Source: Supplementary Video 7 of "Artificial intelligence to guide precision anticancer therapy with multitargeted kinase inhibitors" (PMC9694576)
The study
The authors use a graph-based deep learning system, CancerOmicsNet, to predict how cancer cell lines respond to kinase inhibitors, then test selected drug and cell line pairs by live imaging and counting of nuclei.

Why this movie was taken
It is one of the recordings from those tests. The cells are HCC70, a human triple-negative breast cancer line, treated with 10 µM GW2580, a selective CSF1R (c-FMS) inhibitor; this is the highest of nine doses tested. A separate movie shows HCC70 with DMSO vehicle only. Cells were seeded in 384-well plates, left overnight, given drug and then imaged on an IncuCyte S3 with a 10× objective. Red/orange is a lentiviral nuclear label (Nuclight Red) used to count nuclei; the grey image appears to be transmitted light. Single panel, field 1.75 × 1.29 mm, scale bar 400 µm. The printed clock runs from 0 to 3 days; with 38 frames, this is roughly one every 2 h (interval not stated). The paper repeated the experiment (A and B); which one this is from is not stated.

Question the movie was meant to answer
How do the number, growth and appearance of HCC70 cells change, if at all, over three days in 10 µM GW2580?

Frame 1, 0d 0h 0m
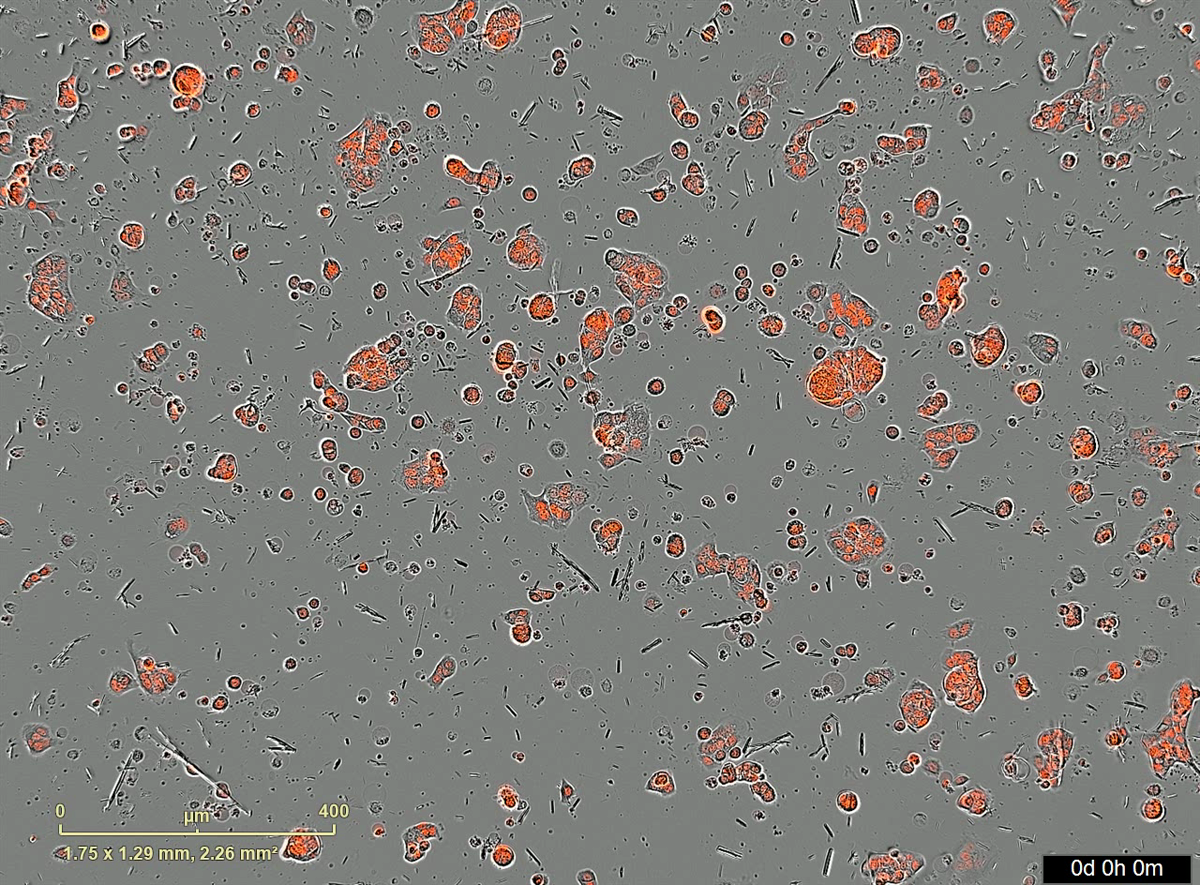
HCC70 is a basal-like triple-negative breast cancer line whose cells keep an epithelial habit: they adhere to one another and enlarge as islands by dividing, with spreading adding to each island's area. Nuclight Red marks the nuclei, so counting them should track cell number. CSF1R normally drives survival and proliferation of macrophages and their precursors, though 16 of 17 breast cell lines in one survey also expressed it; HCC70 was not tested there (PMC3212567). GW2580 blocks its kinase activity, so the movie asks whether these cells depend on CSF1R, or on another kinase hit at 10 µM, with no macrophages deliberately added.

At the start the culture is sparse and unevenly attached. Some cells have joined into islands with many labelled nuclei, either flattened with ragged, spread margins or compact and domed with bright edges, suggesting strong cell-cell cohesion but incomplete spreading. Many others are single, round and refractile: poorly attached, dividing or dying, which one frame cannot separate. Small fragments and pale, unlabelled ghost-like spheres suggest some cells were already dead, probably from plating or handling as this is time zero.

Straight rods and needles, some bundled, lie between the cells. The DMSO field of the same line shows no such rods at this time, so they are probably precipitated drug, which would leave the dissolved dose below 10 µM.

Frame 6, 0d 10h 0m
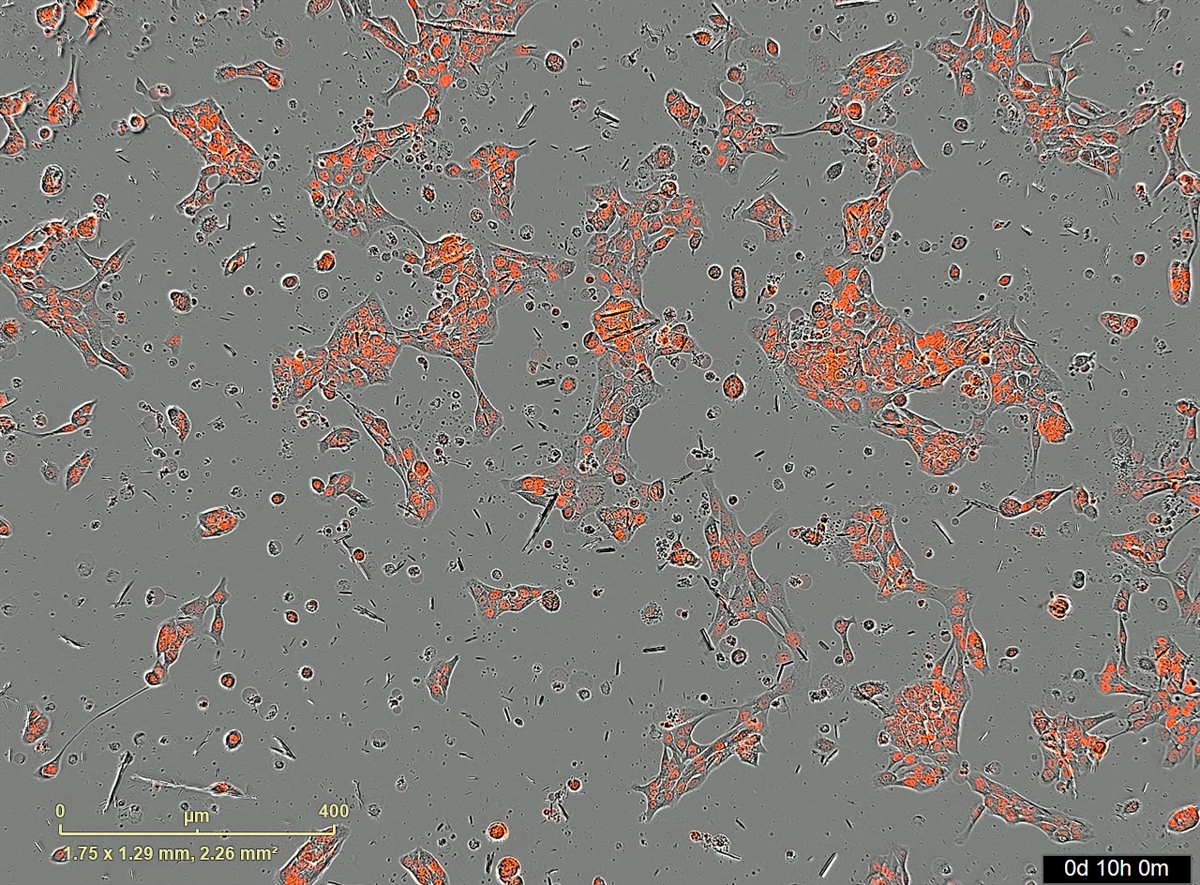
The HCC70 cells are completing attachment and building a connected epithelium, so 10 µM GW2580 is not blocking adhesion, spreading or movement. The domed clusters flatten first, many within about 2 h, and their crowded nuclei separate into distinct discs as the cells thin out. Neighbouring islands then extend pointed protrusions, meet and merge between roughly 2 and 8 h, most clearly in the large central-right sheet. By 10 h cords and sheets of touching cells have replaced many of the isolated clusters. Integrin-based adhesion and actin-driven protrusion probably power the spreading, while cadherin junctions hold the merged cells together.

This growth in area is too fast to be mainly division; spreading, migration and merging explain most of it, and nuclei that become easier to resolve could inflate an early count. Some round cells and granular debris remain, so some death is likely, but without a wave of loss. Rods persist, some now lying across islands without obvious local damage.

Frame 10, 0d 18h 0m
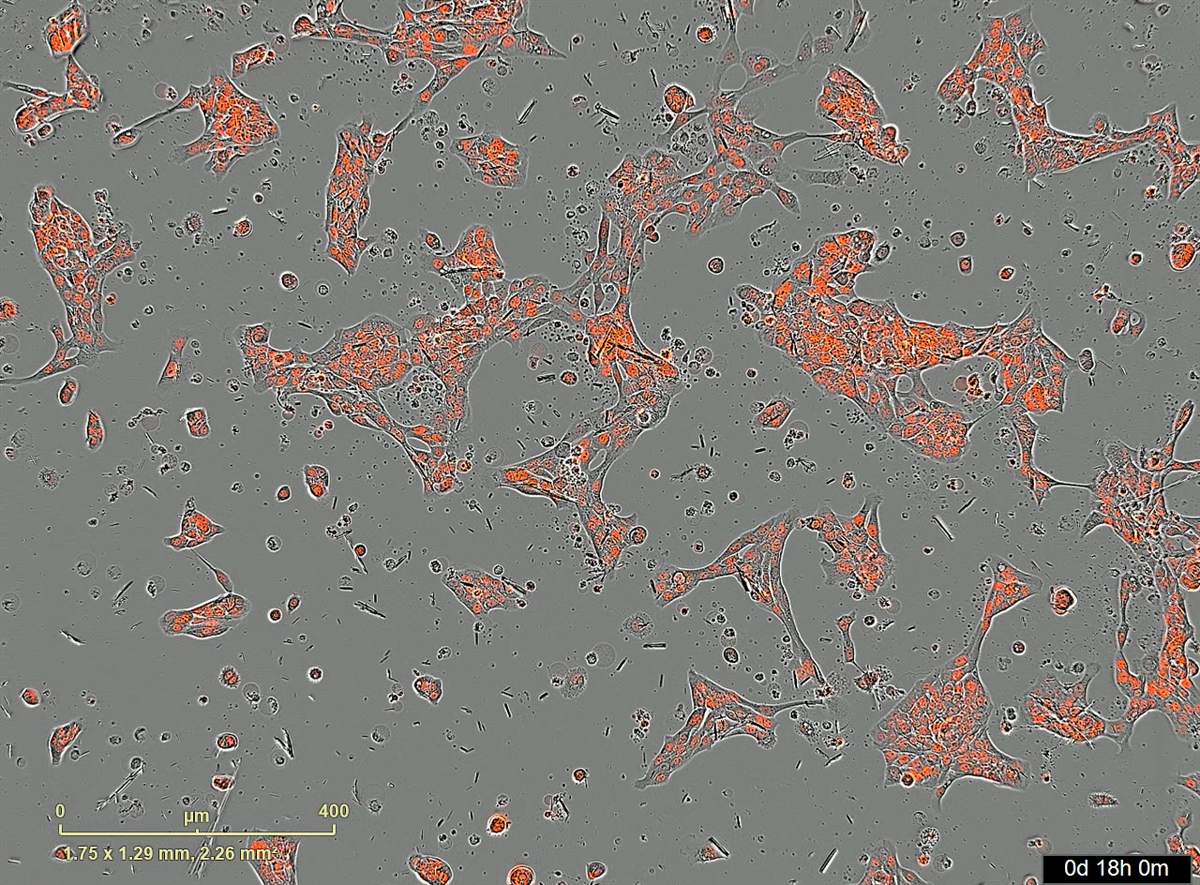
The HCC70 islands have shifted from net spreading to reshuffling: cohesive groups pull on one another, and some links form while others fail. The strand joining the large right-hand sheet to the island above it thins to a single labelled cell by 14 h and touches by only a fine point at 16 h; by 18 h it has parted and the island end has drawn back into a compact mass. Lower down, a bridge between two islands thins to a thread by 16 h and is gone by 18 h. Meanwhile the sheet's tail joins the cells at the far right, and the central islands link into an arc around open substrate. Actomyosin tension exceeding local adhesion probably explains the breaks, so the "connected epithelium" was only a provisional network.

Coverage changes little and no clear rise in nuclei is evident by eye, so growth remains unproven. DMSO-treated HCC70 cells also form networks and hold a nearly flat coverage over these hours, so the plateau does not by itself point to a drug effect. The bright round cell or cluster beside the lower-right island stays round throughout, too long for ordinary mitosis, so poor attachment or dying is likelier. In the central island, rods turn as cells rearrange, suggesting the cells drag them.

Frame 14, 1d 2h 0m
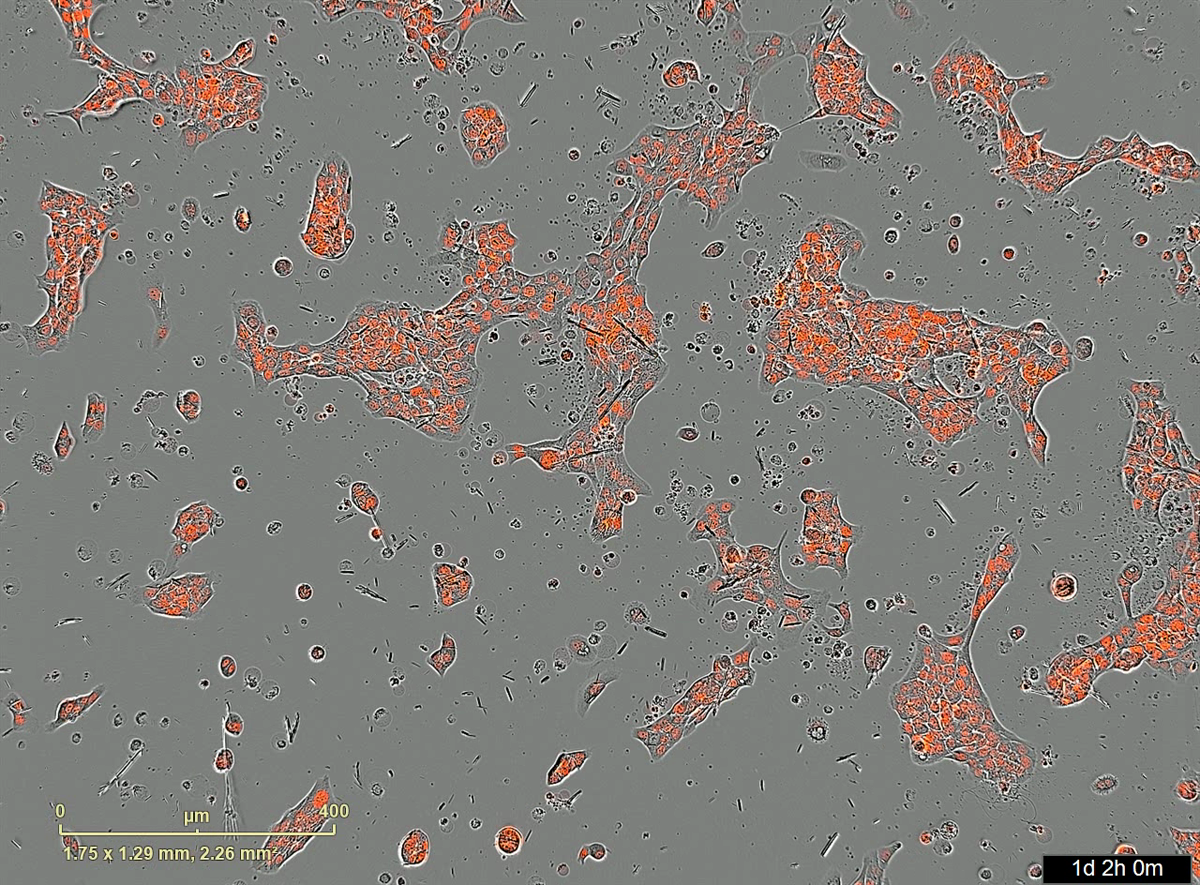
The HCC70 islands are consolidating: cohesive cells close gaps inside their islands while the thin links between islands fail. In the large right-hand sheet, the debris-filled hole shrinks steadily from about 20 h, and the gap between the two arms of the left-central island fills in. Crawling of the bordering cells, contraction of an actin cable around the rim, or both could do this.

The link from the sheet's tail to the far-right cells draws into a fine thread by 22 h to 1d 0h and is gone by 1d 2h, so that junction was temporary. The lower-middle V-shaped island also loses its long leg and gathers into a clump. Broad contacts fare better: the lower-right island fuses into a thick cord with its neighbours by 22 h, probably because more junctions share the tension.

Motility and cohesion therefore persist at this dose. Nuclei show no obvious gain or mass loss by eye, so proliferation is still unresolved. The bright round body nearby remains round.

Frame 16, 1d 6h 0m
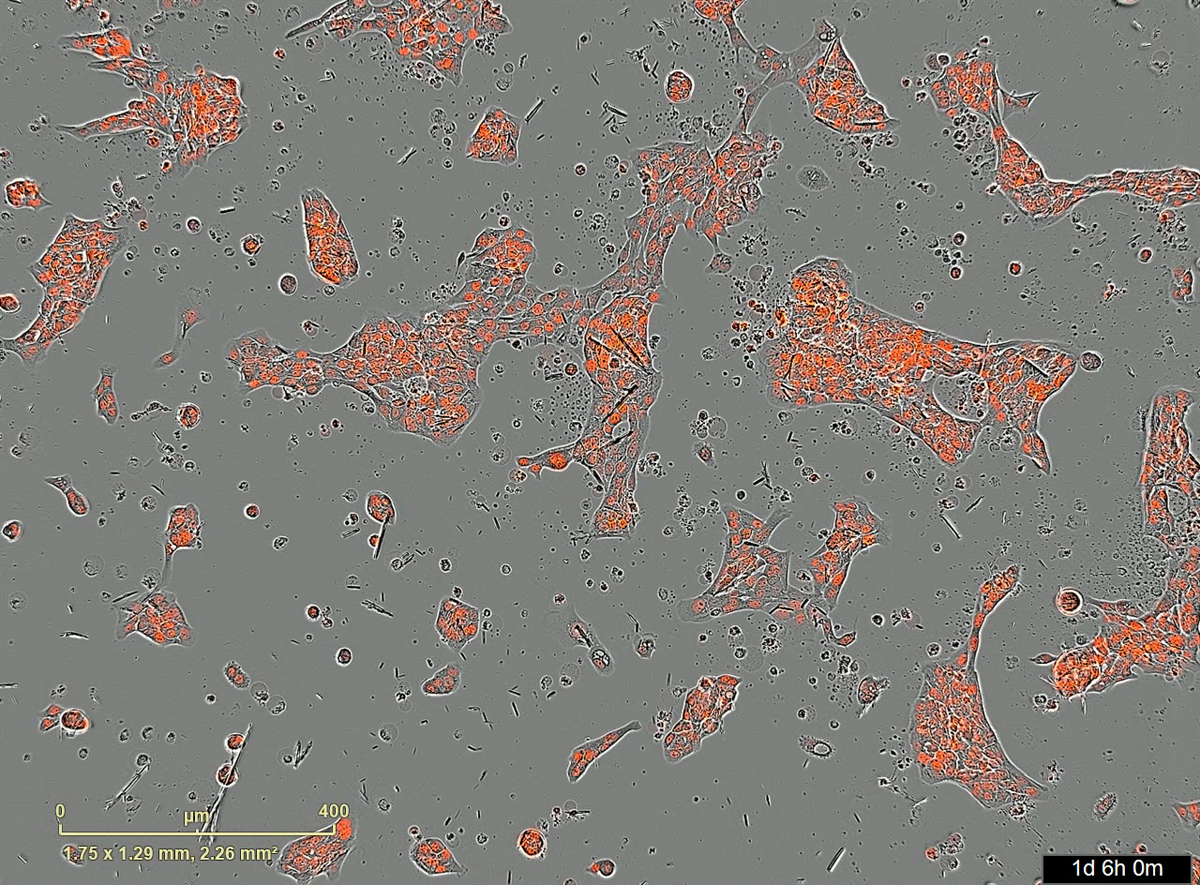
The HCC70 islands keep remodelling with little net change in coverage, and tension is now rounding off exposed lobes. In the large right-hand sheet, the upper lobe draws in and its nuclei crowd together, while labelled and unlabelled debris lies beyond its left edge. The lobe probably contracted or piled up; some of that debris may be cells that died or were shed, but no individual death can be followed.

The sheet's hole does not keep closing: it stays open at about its earlier size, with a smoother rim. Tension around it may be balanced by pulling from the adherent sheet, so the steady closure I described has stalled.

In the lower middle, the V-shaped clump respreads, and its base now appears to meet the neighbouring island, showing that compaction is reversible. Meanwhile, the fine thread beside the upper central island disappears, though the broader neck above it survives.

Motility persists, but neither clear growth nor widespread loss of nuclei is evident by eye.

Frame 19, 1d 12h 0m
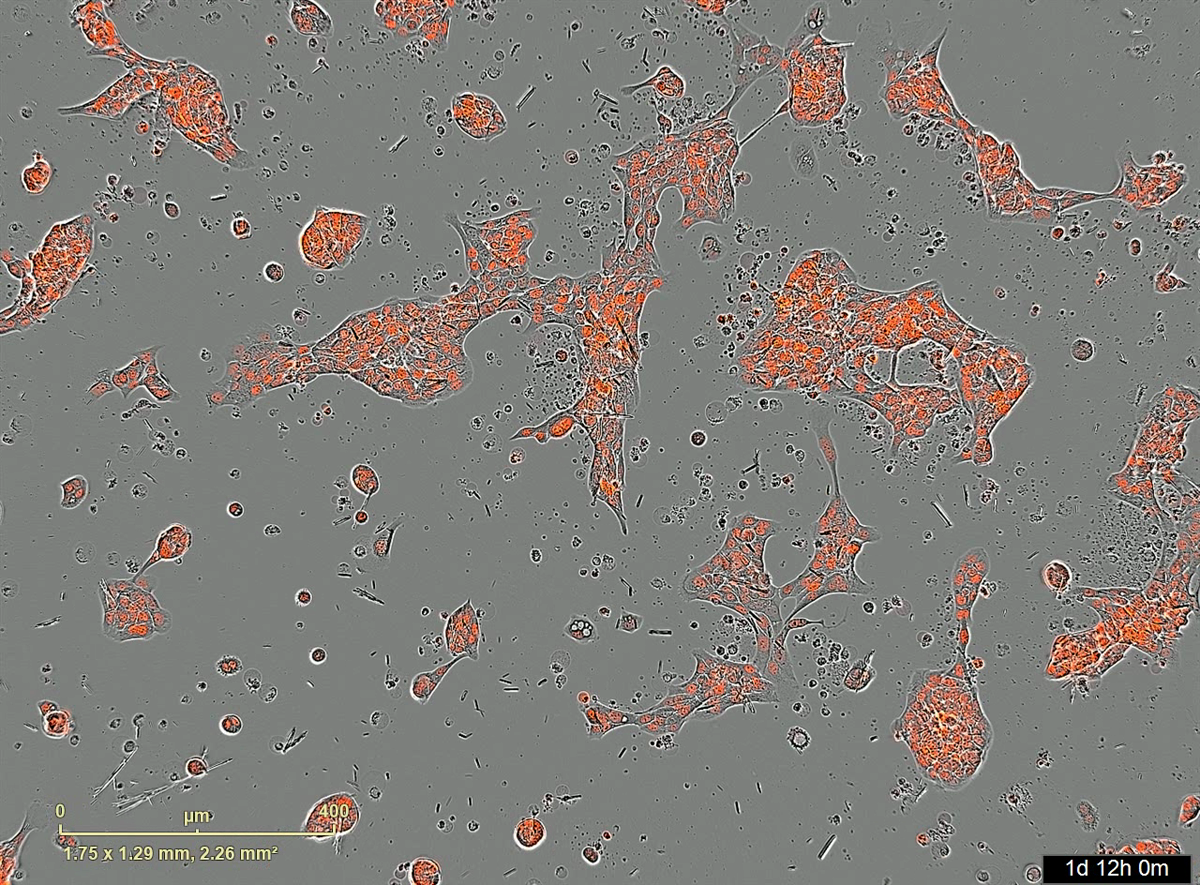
The HCC70 islands are now pulling inward as strongly as they reach out, so tension is opening sheets while new protrusions link other groups. In the large right-hand sheet, the hole narrows by 1d 8h, then widens; by 1d 12h a second gap lies beside it, with only a thin strand between them. The stalled closure I described has therefore reversed, probably because the surrounding arms contract faster than the rim cells can bridge the gap.

The lower-right triangular island withdraws its spread corners from 1d 8h and becomes a compact, probably thicker mass; overlapping nuclei there could lower an automated count without any cell loss.

Other cells still advance: one arm of the V-shaped island extends a long nucleated process toward the sheet, and two groups below it fuse by 1d 10h. A taut thread also joins the two upper islands by 1d 8h and persists.

Growth remains unproven by eye.

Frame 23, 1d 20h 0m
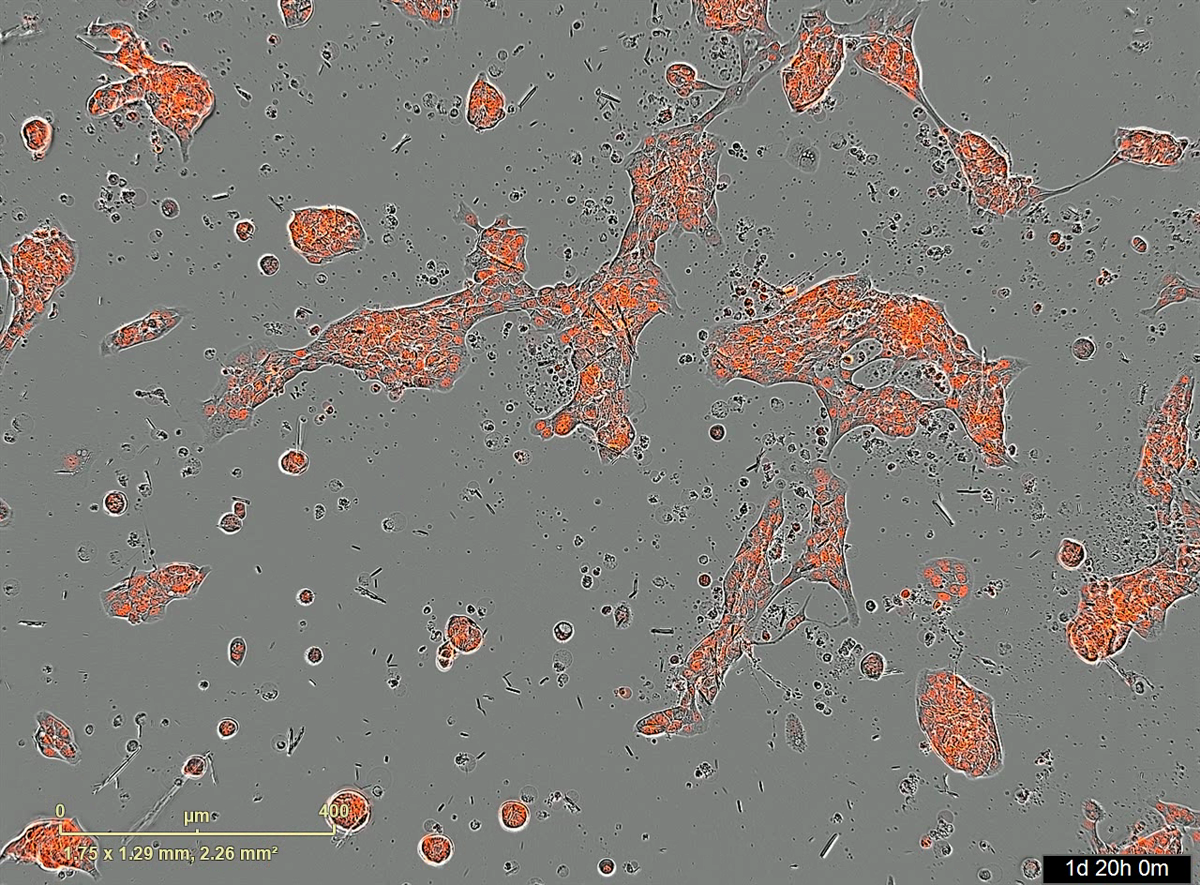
The HCC70 islands now split and join at the same time: groups crawling in opposite directions stretch the cells between them until the link holds or fails. The lobe on the oval lower-right island draws its neck into a thread by 1d 14h to 16h and is free by 1d 18h. The detached group of several cells then rounds up in outline but stays flat, with distinct nuclei, so it left as a viable collective rather than as dying debris.

By contrast, the V-shaped island's process reaches the large sheet by 1d 14h. Its link thins while the cell body moves upward and the sheet extends a protrusion downward, suggesting mutual pulling. The V's other arm elongates into a strip.

The sheet's dividing strand is lost by 1d 18h, merging the gaps, but a bridge crosses again by 1d 20h; opening and closing therefore fluctuate. The central island's downward leg shortens and thickens.

Collective motility clearly survives this dose, but islands are compacting rather than visibly expanding, leaving proliferation unresolved.

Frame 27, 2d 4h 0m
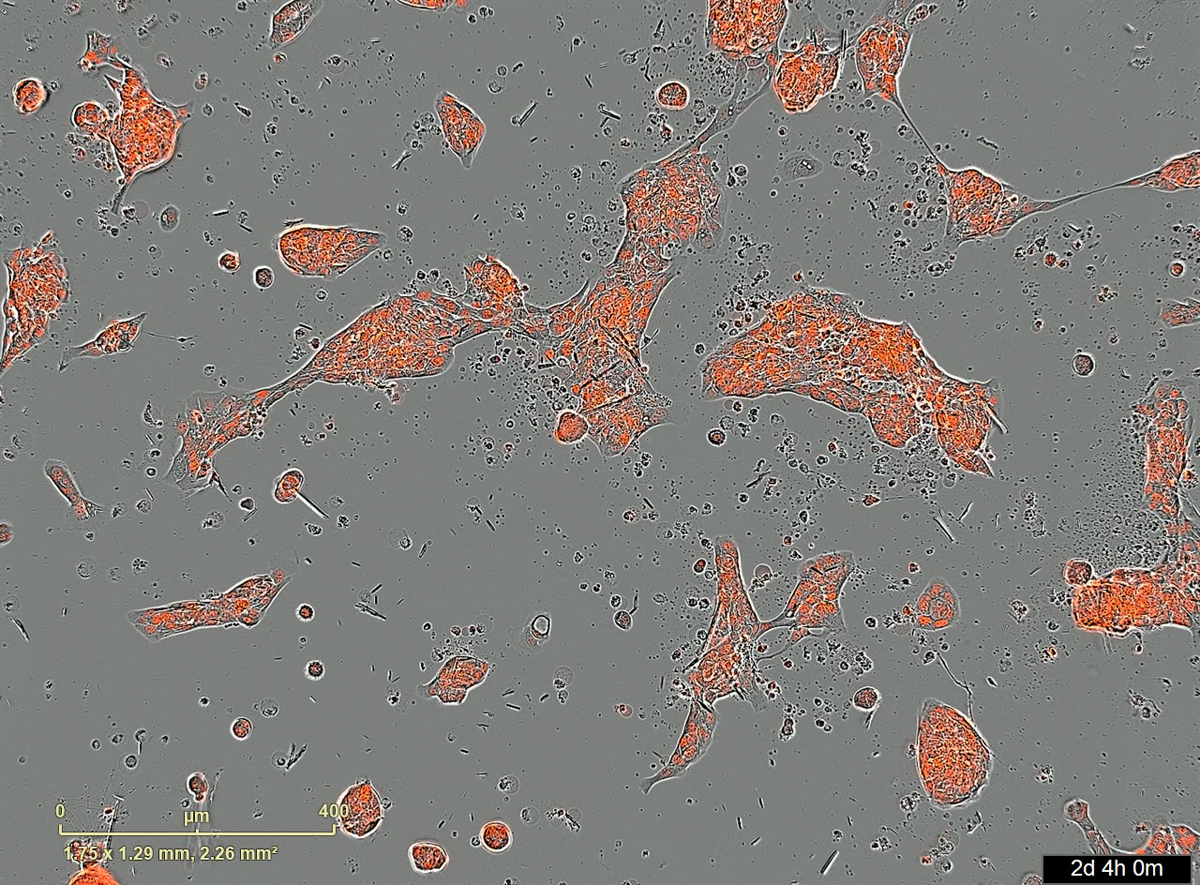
The HCC70 sheet's competing pulls now resolve toward closure, and a probable cell death helps break the outward link. Between 1d 20h and 1d 22h the thin, nucleated leading edge of the V-shaped group's process, which faced the sheet, disappears; a shrunken, labelled remnant held on fine threads and scattered debris lie there instead. One or more stretched leading cells probably died or tore, although retraction of their neighbours could account for part of the loss. The sheet's downward protrusion recoils by 2d 0h. Its lower arm then draws up against the upper one, shrinking the gaps to a debris-marked seam by 2d 4h. Losing that outward pull may have let the arms come together, though rim crawling or contraction could do the same.

The debris-strewn bay beside the central island's right leg stays open, but the leg broadens, and the small foot beside it, with one large and two smaller nuclei, rounds into a refractile cluster by 2d 4h.

The V's freed arm shortens into a broader body but keeps its bridge to the neighbouring strip, whose lower end stretches into a pointed leg. The small detached group stays flat with separate nuclei, supporting its viability.

Lower left of centre, a rounded cluster flattens into an angular island, so some long-rounded cells were poorly attached rather than dying. Adhesion and motility thus persist past two days at this dose; tighter nuclear packing still prevents judging proliferation by eye.

